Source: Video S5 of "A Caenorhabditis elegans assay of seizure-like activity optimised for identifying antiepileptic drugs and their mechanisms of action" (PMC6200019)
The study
The authors place worms in small droplets of the convulsant pentylenetetrazol (PTZ) and score seizure-like movements, to set up a test for antiepileptic drugs. unc-49 mutants lack a GABA-A receptor. In earlier work, PTZ gave them repeated head bobs (the anterior pharyngeal region extends and retracts along the body axis) and a paralysed posterior.

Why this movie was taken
If it is Video S5, it shows an unc-49 young adult pre-incubated in ethosuximide, an antiepileptic drug (about 2 h, up to 4 mg/ml), then kept in ethosuximide plus PTZ (standard 7 mg/ml, 15 min). Single panel, one worm, transmitted light on a stereomicroscope, no fluorescent marker. Scoring windows were 30 s; the movie's frame interval and scale are not given.

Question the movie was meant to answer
How does the worm move in PTZ, does it make head bobs, and how do its anterior and posterior body move?

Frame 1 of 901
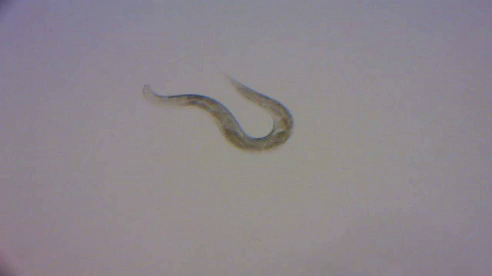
The animal is a young adult worm whose posture is set by the balance of excitation and inhibition onto its body-wall muscle. Normally, cholinergic motor neurons contract muscle on one side while GABAergic D-type neurons relax the opposite side through UNC-49 receptors, so dorsal and ventral bends alternate along the body. Separate head motor circuits steer the anterior end. Without UNC-49, opposing muscles can contract together and the worm shortens. PTZ blocks GABA-A receptors in other systems, so its effect in unc-49 mutants suggests additional targets. The movie asks whether ethosuximide, classically considered a T-type calcium channel blocker, prevents head bobs and posterior paralysis; if this is instead the cca-1 mutant, UNC-49 should be intact and the T-type channel is what is missing.

At this moment the body muscle holds opposite bends: a shallow one behind the head and a deep one through the midbody and posterior, which carries the whip-like tail back toward the anterior. The blunt, pale end is the head, ahead of the darker, granule-filled intestine. The worm is therefore not locked straight or obviously shortened by co-contraction. A single posture cannot separate active swimming from a bend held by a paralysed posterior, nor show head bobs.

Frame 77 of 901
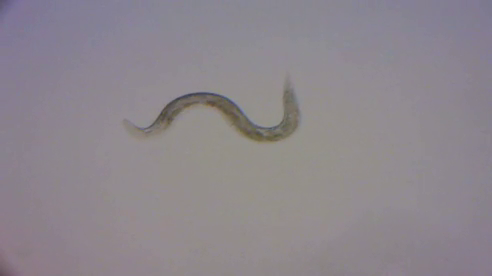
The worm's body-wall muscle is carrying a slow bending wave from head to tail, the direction that drives forward movement. The neck bend deepens, the bend behind it moves back and strengthens, and the deep midbody bend shifts toward the tail, so the hook opens and the tail trails behind. The bends stay almost fixed in place while the body slides partway through them, mostly in the first half of the interval; then head and tail nearly stop.

A posterior fixed in one posture, left open earlier, now looks unlikely. Passive towing may help pull the tail around, but a bend kept deep as it shifts backward suggests that posterior motor neurons and muscle still alternate, perhaps with stretch feedback from the segment in front. The head swings sideways without clear repeated shortening, so no head bob shows, though a very brief one could be missed. If the 901 frames span the 30 s scoring window, this wave is far slower than normal swimming. Neither observation yet shows drug rescue.

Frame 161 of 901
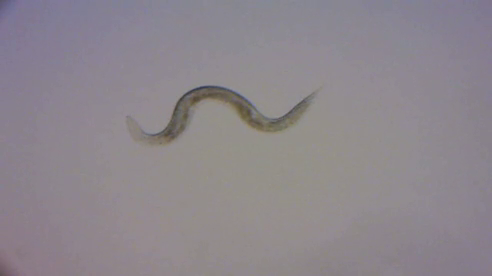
The worm continues its head-to-tail bending pattern after a brief near-pause: muscle on one side of the neck contracts over a longer stretch while the posterior unbends. The neck bend broadens and spreads back into the anterior intestine, tilting the head, and the hooked tail swings outward. The changes are slight at first and then larger at both ends, yet the head tip gains almost no ground, so this bending produces little thrust.

The tail tip moves away from the head, which argues against passive towing. Posterior muscle is probably relaxing, with elastic recoil of the pressurised body helping to open the bend; opposing muscle could also be contracting. The midbody's opposite bend deepens and moves tailward behind it, as expected if it is to replace the fading one, but it has not yet reached the posterior. Posterior alternation is therefore plausible, while a complete reversal there has not been seen.

The head sweeps sideways without visible repeated shortening, so there is still no evidence of head bobs. Without an untreated comparison, this cannot be credited to ethosuximide.

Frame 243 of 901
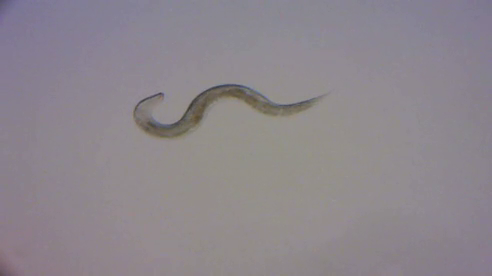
The head and neck muscle on one side keeps contracting, curling the nose back toward the body, while the existing bends travel tailward. The nose advances steadily around one arc, then the curl spreads into the anterior intestine and the extreme anterior straightens as the deepest contraction passes behind it. In other work, GABAergic RME neurons limit head-bend amplitude mainly through GABA-B receptors on SMD neurons, and this brake still works in unc-49 mutants (PMC4854516). Loss of UNC-49 is therefore not an obvious cause of this deep curl; a steep turn, PTZ or a general shift in motor excitability could explain it.

The midbody bend also shifts rearward along the body, most clearly late in the interval, so coordination extends beyond the head. The posterior bend flattens as it moves back, with the opposite midbody bend advancing behind it. That is what a travelling wave would give, so the flattening alone does not show weak posterior drive. Unlike in the first interval, the bends slip backward through the surroundings and the tail gains no ground, so little propulsion results.

Body length looks roughly unchanged and the nose does not extend and retract: this is a sustained lateral bend, not a visible head bob.

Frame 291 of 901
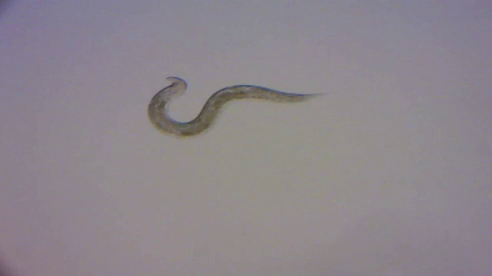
The head muscles have now switched sides: the nose, which had been curling inward toward the body, flexes outward and back while the neck behind it stays strongly curled. The tip first rounds off, probably because it is partly foreshortened as it turns, then emerges as a hook in the opposite direction, mostly late in the interval. This looks like the next half-cycle of head bending. Cholinergic SMD and RMD motor neurons, known from other work to drive such alternation, are likely candidates. The earlier curl therefore was not a locked contraction of the whole head.

The deep curl and the midbody bend behind it both shift tailward, so the anterior wave persists. The old bend near the tail fades and moves to the tail end, while the front of the posterior begins to curve the opposite way with the arriving midbody bend. The posterior is close to straight at this changeover, which by itself does not show weak drive. Bends slip backward and the tail barely moves, so thrust stays poor.

The body does not clearly shorten, and the nose reverses once by bending rather than repeatedly extending and retracting, so this is not convincing evidence of a head bob.

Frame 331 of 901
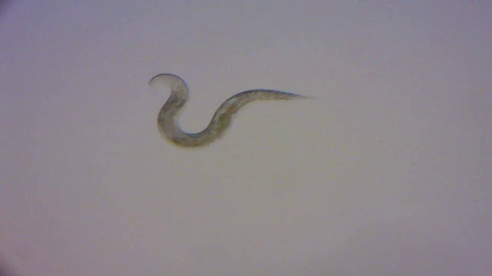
The head's new bend is now becoming the leading part of the body wave. Muscle that had just flexed the nose outward keeps contracting, and the bend widens from a small hook at the tip to an arc through most of the pale pharyngeal region, quickly at first and then slowly. The older neck curl opens on its front side and moves back along the intestine-filled body, so each region hands its bend on while the head starts the opposite one.

The midbody bend also moves into the previously near-straight posterior, which now arches the opposite way from its first bend. The posterior therefore alternates: the wave reaches it only slightly shallower than it was in the midbody. Recoil alone would straighten this region rather than reverse it, so posterior muscle probably contracts, although bending passed on through the elastic body could contribute. The tail gains only slightly, so thrust remains low.

The head appears longer as it unfolds into view, which could mimic extension, but no retraction follows. This is still lateral bending, not a head bob.

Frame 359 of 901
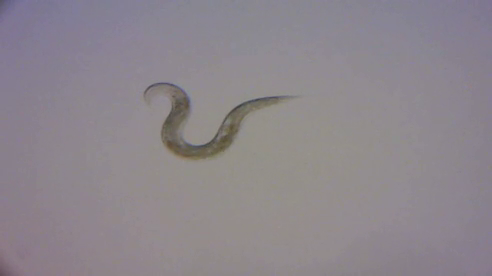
The head muscles keep contracting on the side they switched to, so the same half-cycle of head bending continues rather than reversing. The nose curls further round toward the neck, slowly at first and a little more at the end, and the bend now occupies most of the pale pharyngeal region. Sustained SMD-type motor drive is a plausible cause, but it cannot be seen here, and neither can any effect of missing UNC-49 or PTZ.

Behind it, the deep anterior-to-midbody bend tightens slightly and moves sideways through the fluid, with little travel along the body. The posterior arch keeps its depth and moves toward the tail, so the wave still runs through the posterior and replaces the older downward curve at the tail. The tail tip is drawn modestly toward the head, perhaps mainly because the tightening bend pulls it in, so this need not be posterior thrust.

The nose makes no repeated extension and retraction, so still no head bob is visible.

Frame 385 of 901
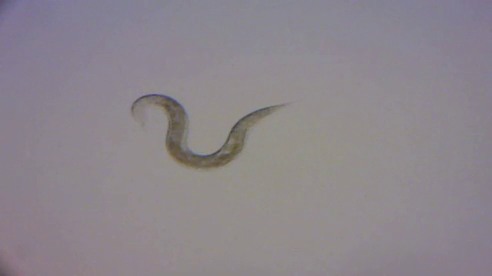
The head bend has stopped tightening for now and is being passed back into the body, so the head's half-cycle is joining the travelling wave. The pharyngeal arc broadens steadily rather than curling further, and the front of the intestine now enters it. The nose points alongside the neck instead of hooking inward. Relaxation near the tip while contraction recruits the muscle just behind would explain this, though the motor neurons cannot be seen.

The deep midbody bend becomes shallower and moves a little tailward, and the posterior arch moves tailward by about the same amount, so the wave travels along the whole body. The tail stays nearly straight behind the arch. The tail follows slightly in the forward direction, but the whole body also shifts sideways by a similar or larger amount; drift or slip could account for much of that, so effective thrust remains small.

The nose reaches out once, gradually, as its curl opens, without a retraction along the body axis. This still does not qualify as a head bob.

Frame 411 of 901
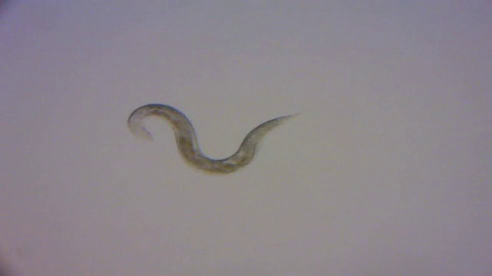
The head muscles on the same side resume tightening, so the nose curls steadily inward until it points back toward the neck. The bend behind it also broadens into the anterior intestine. The head is still in the same half-cycle, holding its bend while passing it back. Prolonged SMD-type drive remains a plausible cause; what prolongs it cannot be told from this movie.

The midbody bend moves toward the tail and opens on its anterior side, as expected if muscle there relaxes while muscle further back takes over. Propagation therefore continues behind the head. The posterior arch keeps its curvature as it nears the tail, while the midbody's opposite bend advances behind it, so the posterior is being handed its next reversal.

The tail shifts away from the head and the whole body is displaced sideways, so the wave gives almost no forward progress; fluid drift may add to this. The nose bends slowly around one arc without repeated extension and retraction, so no head bob is visible.

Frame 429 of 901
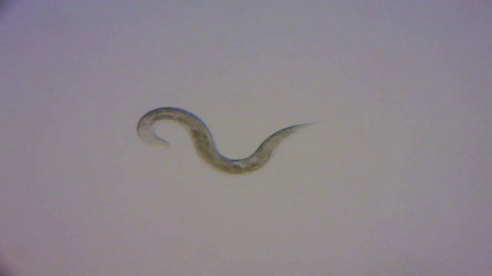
The head muscles extend the same half-cycle: contraction on the inner side continues, and the nose rotates steadily until it points roughly tailward, tucked beneath the neck. No side-switch appears yet, unlike the reversal that followed the first curl. Sustained SMD-type drive remains plausible, but neither a missing GABA brake nor PTZ can be identified as the cause.

Behind the curl, the midbody bend opens as the body in front of it slants less steeply, and its deepest point moves slightly tailward relative to the pale patch inside the body. The wave is still travelling, but slowly. The posterior holds only its shallow arch while the tail swings slightly sideways, giving no new sign of strong alternation there.

The whole animal moves tailward at a nearly even pace. A head-to-tail wave should push it forward, so fluid drift probably dominates over thrust; reversal is unlikely because the bends do not run headward.

The nose shows no repeated axial extension and retraction, so there is still no head bob.

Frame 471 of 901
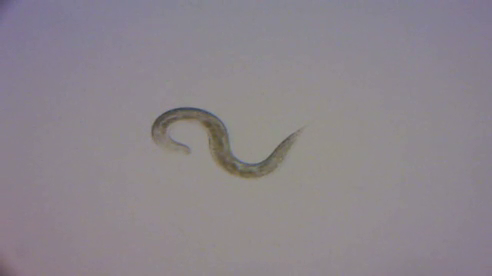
The worm is deepening its midbody bend while still passing its bends tailward. The head stays in the same half-cycle, and its curl widens as muscle along the anterior intestine joins in. The part of the body between the two main bends steepens, reversing the opening noted last time. The nose tip now flexes very slightly outward, possibly the start of a side-switch, but too small to be sure.

The midbody bend spreads into the posterior with its depth kept, and the previous opposite arch is pushed off the tail end, leaving only the tail nearly straight. The posterior has thus reversed again, back to the side of its first bend. This bend is about as deep there as in the midbody, which argues against weak posterior drive, although mechanical coupling to the midbody could help.

The head and midbody shift tailward early, then almost stop, while the tail is drawn steadily headward. Deeper bending probably brings the two ends together; slight co-contraction or tilt cannot be excluded. Because the front gains no ground, the tail's approach is not evidence of useful thrust.

The nose shows no repeated axial extension and retraction, so no head bob is visible.

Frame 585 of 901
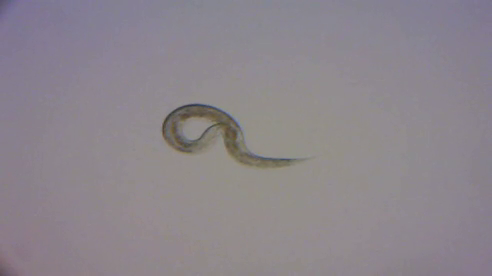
The worm carries its one-sided neck bend into a closed loop while the nose begins the opposite bend. Inner-side muscle through the neck and anterior intestine contracts further, and the head steadily sweeps round to meet or cross the midbody by about mid-interval. The loop resembles the deep omega turns worms use to reorient, in which SMD and RIV neurons are implicated (PMC5030097). What deepens it here cannot be told.

The slight outward nose flex noted last time levels for a while, then returns before the head reaches the midbody. Afterwards the visible head edge becomes clearly S-shaped, the curve growing toward the end. Because the outward flex precedes overlap, it is probably a side-switch of the head muscles, although pressing against the midbody could add to it.

The posterior bend moves tailward and opens gradually, and the tail swings down until nearly straight. Relaxation with elastic recoil could do this. The animal drifts slightly tailward, without useful thrust.

No axial head bob shows while the nose is visible; overlap with the midbody then hides the tip, so later bobs cannot be judged well.

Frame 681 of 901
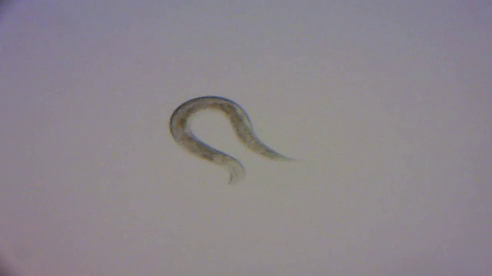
The worm leaves its omega-like loop by relaxing the neck curl and letting the head's new opposite bend emerge. For about the first third of the interval it barely moves, and the S-shape of the head edge persists without spreading back. The head then sweeps off the midbody, and the pale pharyngeal region emerges with its nose bent outward, first slightly and then as a clear hook. This fits a side-switch already begun before the overlap and held up while the head lay across the midbody, though contact may have shaped it. Alternation of SMD/RMD motor neurons is a likely cause, so the deep loop was not a locked contraction.

The loop widens into an arch as the anterior intestine straightens and the main bend passes back into the midbody. The posterior's older bend moves off into the tail, where it remains as a gentle opposite curve, and the posterior ahead of it straightens as the midbody bend approaches. This is another changeover there. The tail is drawn slightly headward late, but there is little net progress.

The nose unfolds once without retracting: no head bob is visible, though overlap hid it early on.

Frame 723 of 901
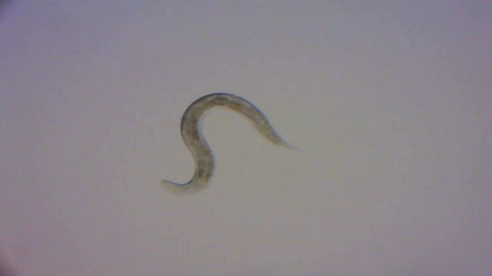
The worm is turning its new head bend into the leading part of the next body wave. Head muscles on the outward side keep contracting, so the nose rotates steadily away from the old loop. The bend grows from a small hook into an arc through the pharyngeal region, then draws in the front of the intestine. The head has now returned to the side it used for the first curl. Its switches lie hundreds of frames apart, so head alternation is intact but very slow. PTZ, ethosuximide or the genotype could each slow it; in other work, unc-49 mutants already undulate more slowly than wild type in liquid (PMC7986531).

The old loop opens and its bend passes back through the midbody into the front of the posterior, pushing the posterior's older opposite bend to the tail tip. The wave therefore enters the posterior again; active contraction and bending passed on from the midbody could both contribute. The midbody slips tailward and the tail gains no headward ground, so thrust remains poor.

The pharyngeal region looks longer as it unfolds, but the nose sweeps one way without retracting: no head bob is visible.

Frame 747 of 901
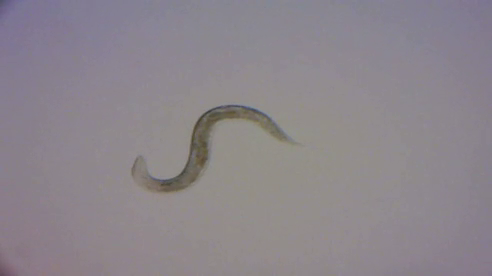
The worm is deepening its new head bend and handing it back into the body. Inner-side head muscle keeps contracting, so the nose turns steadily through nearly a quarter circle, until it points back alongside the body rather than away from it. The bend becomes a broad arc that takes in the pharyngeal region and the front of the intestine. SMD-type motor drive probably sustains the contraction while body motor neurons recruit muscle just behind.

The older opposite bend opens on its anterior side and its crest moves tailward, leaving a straighter stretch between the two bends. That crest now lies at the border of midbody and posterior, and only the tail tip still curves the other way, so head-to-tail propagation is clear along most of the body.

The head and anterior intestine reach outward as the old bend unfolds, but the tail tip barely moves and the crest slips tailward, so this is mostly uncurling rather than whole-body progress. The nose makes one smooth lateral sweep without axial retraction, so there is no head bob.

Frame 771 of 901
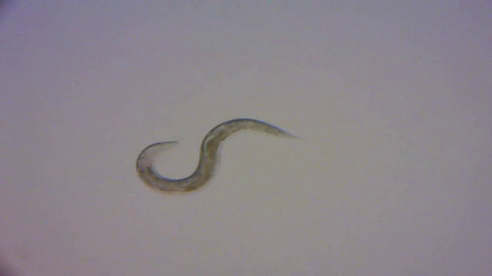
The worm deepens the same head half-cycle and feeds it into the body wave. Inner-side head muscle keeps contracting, turning the nose from alongside the body to face the midbody. It turns quickly for about the first half of the interval, then slows. The granule-rich front of the intestine moves headward from the deepest part of the bend to its front limb, while the bend shifts only slightly tailward in the surroundings. The anterior body therefore partly slides through its bend, as in the first interval.

Behind it, the older midbody bend moves into the posterior without losing depth, and the tail's last opposite curve disappears. The posterior has therefore reversed again along nearly its whole length. The tail tip rises slightly but gains little headward ground. Unbending of the midbody can supply much of the anterior advance, so this need not reflect posterior thrust.

The nose looks longer and needle-thin because its pale inner edge fades from view, so this is not evidence of axial extension. It sweeps one way without retracting, so no head bob is visible.

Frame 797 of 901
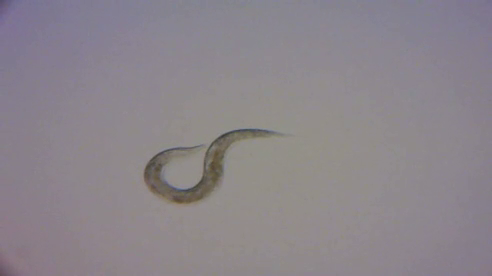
The worm is closing its one-sided head bend into a second loop, while the front of the head begins to bend the other way. Inner-side neck muscle stays contracted, and the nose advances steadily until it almost reaches the midbody. Late in the interval the nose tip flexes outward, giving the head a shallow S-shape before any clear contact. That favours a new SMD/RMD-driven side-switch over deflection by the body, and resembles the outward flex that preceded the first loop's overlap.

The granule-rich anterior intestine moves further round onto the front limb of the loop, so the bend continues to pass backward along the body. The posterior arch keeps most of its depth and shifts tailward while the tail stays nearly straight behind it, so the wave still runs through the posterior. The tail gains little headward ground while the body slips sideways, leaving thrust poor.

The nose advances once without axial retraction: no head bob is visible.

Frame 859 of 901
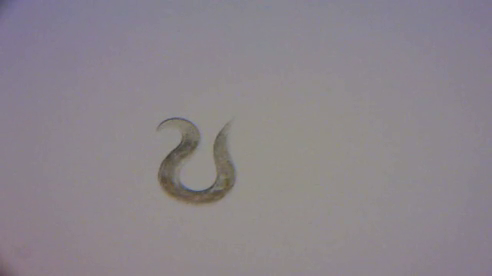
The head muscles switch sides again, and the change persists. The slight outward flex seen before contact grows slowly, then becomes a clear hook by mid-interval and finally a deep arc through the pharyngeal region. Although the nose comes close to or touches the midbody, its continued bending in the open supports SMD/RMD alternation over deflection. The nose's two full half-cycles now seen are of similar length, roughly 235 and 270 frames, so head alternation is slow but fairly regular. The neck followed this switch much sooner than the previous one, which was held up during the overlap.

The neck curl opens at its front as its bend passes back, turning the loop into a U through the midbody and posterior. The posterior swings strongly round and reverses, bringing the tail headward and pushing its former bend into a distinct opposite curve near the tail. Posterior muscle is probably recruited, though coupling from the midbody may help. The midbody slips slightly tailward, so the tail's approach reflects bending more than thrust.

The body also looks about 5% shorter than before the interval. Mild co-contraction could do this, but tightly bent, tilted posture is an alternative.

The nose sweeps sideways without axial retraction: no head bob is visible.

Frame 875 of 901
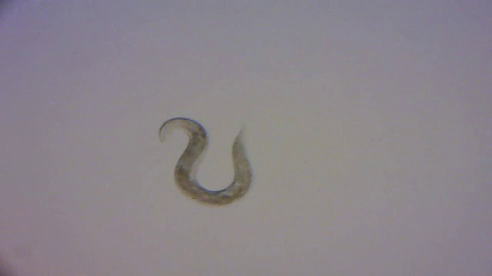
The worm deepens the head bend it has just switched to and starts passing it back into the body. Inner-side head muscle keeps contracting, so the nose first reaches slightly outward and then turns down and back toward the neck. The arc now spans most of the pharyngeal region, and the front of the dark intestine enters it. Continued SMD/RMD drive at the tip, with body motor neurons recruited behind it, would explain this.

The front limb of the midbody U straightens and steepens, as expected if its muscle relaxes while the older bend moves tailward. The posterior keeps its strong bend, and the opposite curve near the tail shifts toward the tip, so recruitment persists and the wave still runs off the end. The whole body shifts tailward and sideways, faster late in the interval, and carries the tail away from where it was rather than headward. Slip or fluid drift therefore outweighs thrust.

The nose's small outward-then-inward path follows the curling arc and occurs once, with no visible shortening of the pharyngeal region: this is not a head bob.

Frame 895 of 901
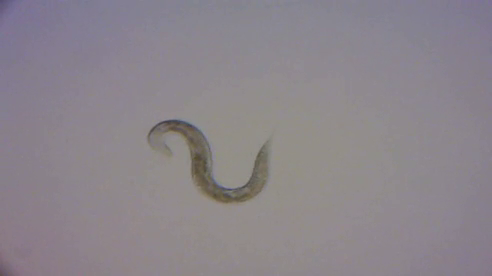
The worm deepens its current head bend and draws the anterior intestine into it while the older U-shaped bend opens. Inner-side head muscle keeps contracting, so the nose curls from pointing down beside the neck to pointing back at the midbody, faster in the second half. Dark intestine now reaches the crest of the arc, showing that the bend has passed back along the body. Continued SMD/RMD drive with recruitment of body motor neurons is the likely cause.

The whole body first slips sideways; then the midbody nearly stops while the front reaches outward. The U opens from its front as its bend moves tailward, while the posterior keeps nearly all its curvature, and the opposite curve passes off the tail. The tail swings away from the head as a result, without clear thrust.

No axial extension and retraction appears. The sampled movie therefore shows slow anterior bending and a posterior that alternates with the wave but propels the worm little, without visible head bobs. That fits ethosuximide protection, but cannot establish it without the untreated comparison and a confirmed genotype.

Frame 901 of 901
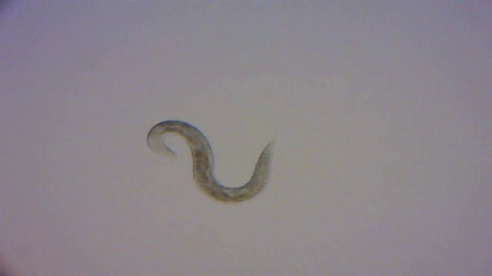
The worm ends the movie still in the same slow head half-cycle. Inner-side head muscle keeps contracting a little, so the nose turns slightly further toward the midbody in small, even steps. The bend behind it holds its place, with dark anterior intestine still at its crest. The posterior limb of the U leans slightly outward and the tail tip moves a little away from the head, while the posterior bend keeps its depth. Neither end gains useful ground.

So few frames cover only a small fraction of one head bend, and they show neither a side-switch nor axial extension and retraction of the pharyngeal region. My last summary needs one qualification: the nose was hidden during part of the looped turn, so head bobs are unseen rather than excluded throughout. A cca-1 mutant with intact UNC-49 could also move without bobs, so the absence of visible bobs alone cannot tell drug protection from genotype.

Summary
The worm moves by alternating head bends that body motor neurons and muscle pass tailward. Throughout the movie this system runs slowly but in order. From frames 1 to 77 a bend travels back and the body partly slides through it. The head then curls to one side (161–243) and switches at about 290, and the new bend spreads back by 331. The nose turns tailward (411–471) and begins the next switch at about 525, just as the head meets the midbody in a loop; that new bend is held up while the head overlaps the body and emerges by 649–681. The head forms a near-loop on the other side (771–797) and switches a third time at about 797. At frame 901 that half-cycle is still under way. The posterior follows the wave, reversing its bend around 259, 377, 660–675 and 820 with curvature similar to the midbody's. Bends usually slip through the fluid, so the worm gains little ground. If 901 frames span 30 s, the nose's half-cycles last about 8–9 s, far slower than normal swimming.

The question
The movie answers the question partly. It describes the movement well: the anterior makes slow, deep lateral bends with side-switches (about 290, 525 and 797), and bends travel tailward (1–77, 291–331, 681–771). The posterior is not paralysed: it bends alternately to both sides (331, 471, 771, 859). In an unlabelled companion movie of the same paper, the posterior stays almost fixed and its curvature varies less than a tenth as much. Elastic recoil could straighten the posterior but not reverse it; posterior muscle, or bending passed on from the midbody, must do that. No head bob is visible, because the nose sweeps sideways without repeated axial extension and retraction. Bobs are unseen rather than excluded, since the nose was hidden around 530–645 and brief events could be missed. The body also looks about 8% shorter by 859–901 than at the start, which could be mild co-contraction or an effect of tight, tilted posture. Whether ethosuximide caused this pattern cannot be told without an untreated comparison and confirmed genotype.

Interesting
1. The worm forms deep loops on both sides (585 and 797). Classic omega turns are strongly ventral (PMC5030097), so this may be a general failure to limit head bending. Loss of UNC-49 alone is a poor explanation, because RME neurons limit head bends mainly through GABA-B receptors on SMD and still do so in unc-49 mutants (PMC4854516). Confidence is low to moderate. Dorsal and ventral sides could be marked, and unc-49 and GABA-B mutants compared with and without PTZ.

2. The worm holds S-shaped, crawl-like postures in fluid (331, 771) instead of the usual C-shaped swimming bends. Loss of GABA transmission may be enough: GABA mutants swim slowly, with a shorter wavelength shown for unc-25 (PMC7986531). The drugs could add to it. The shape is clear, the cause is not. Frequency and wavelength could be measured with each drug alone, across genotypes and fluid viscosities.

3. The nose's half-cycles are similar (roughly 235 and 270 frames), but the neck follows after very different delays (roughly 80, 190 and 65 frames). The longest delay coincides with the head lying across the midbody. Handing the bend backward may therefore vary more than the head's own rhythm, perhaps because contact or a pause blocks it. Confidence is moderate for the timing in one animal and low for the cause. Longer recordings of many worms, with calcium imaging of SMD/RMD neurons and of anterior and posterior muscle, would test this and show whether posterior bends are active.

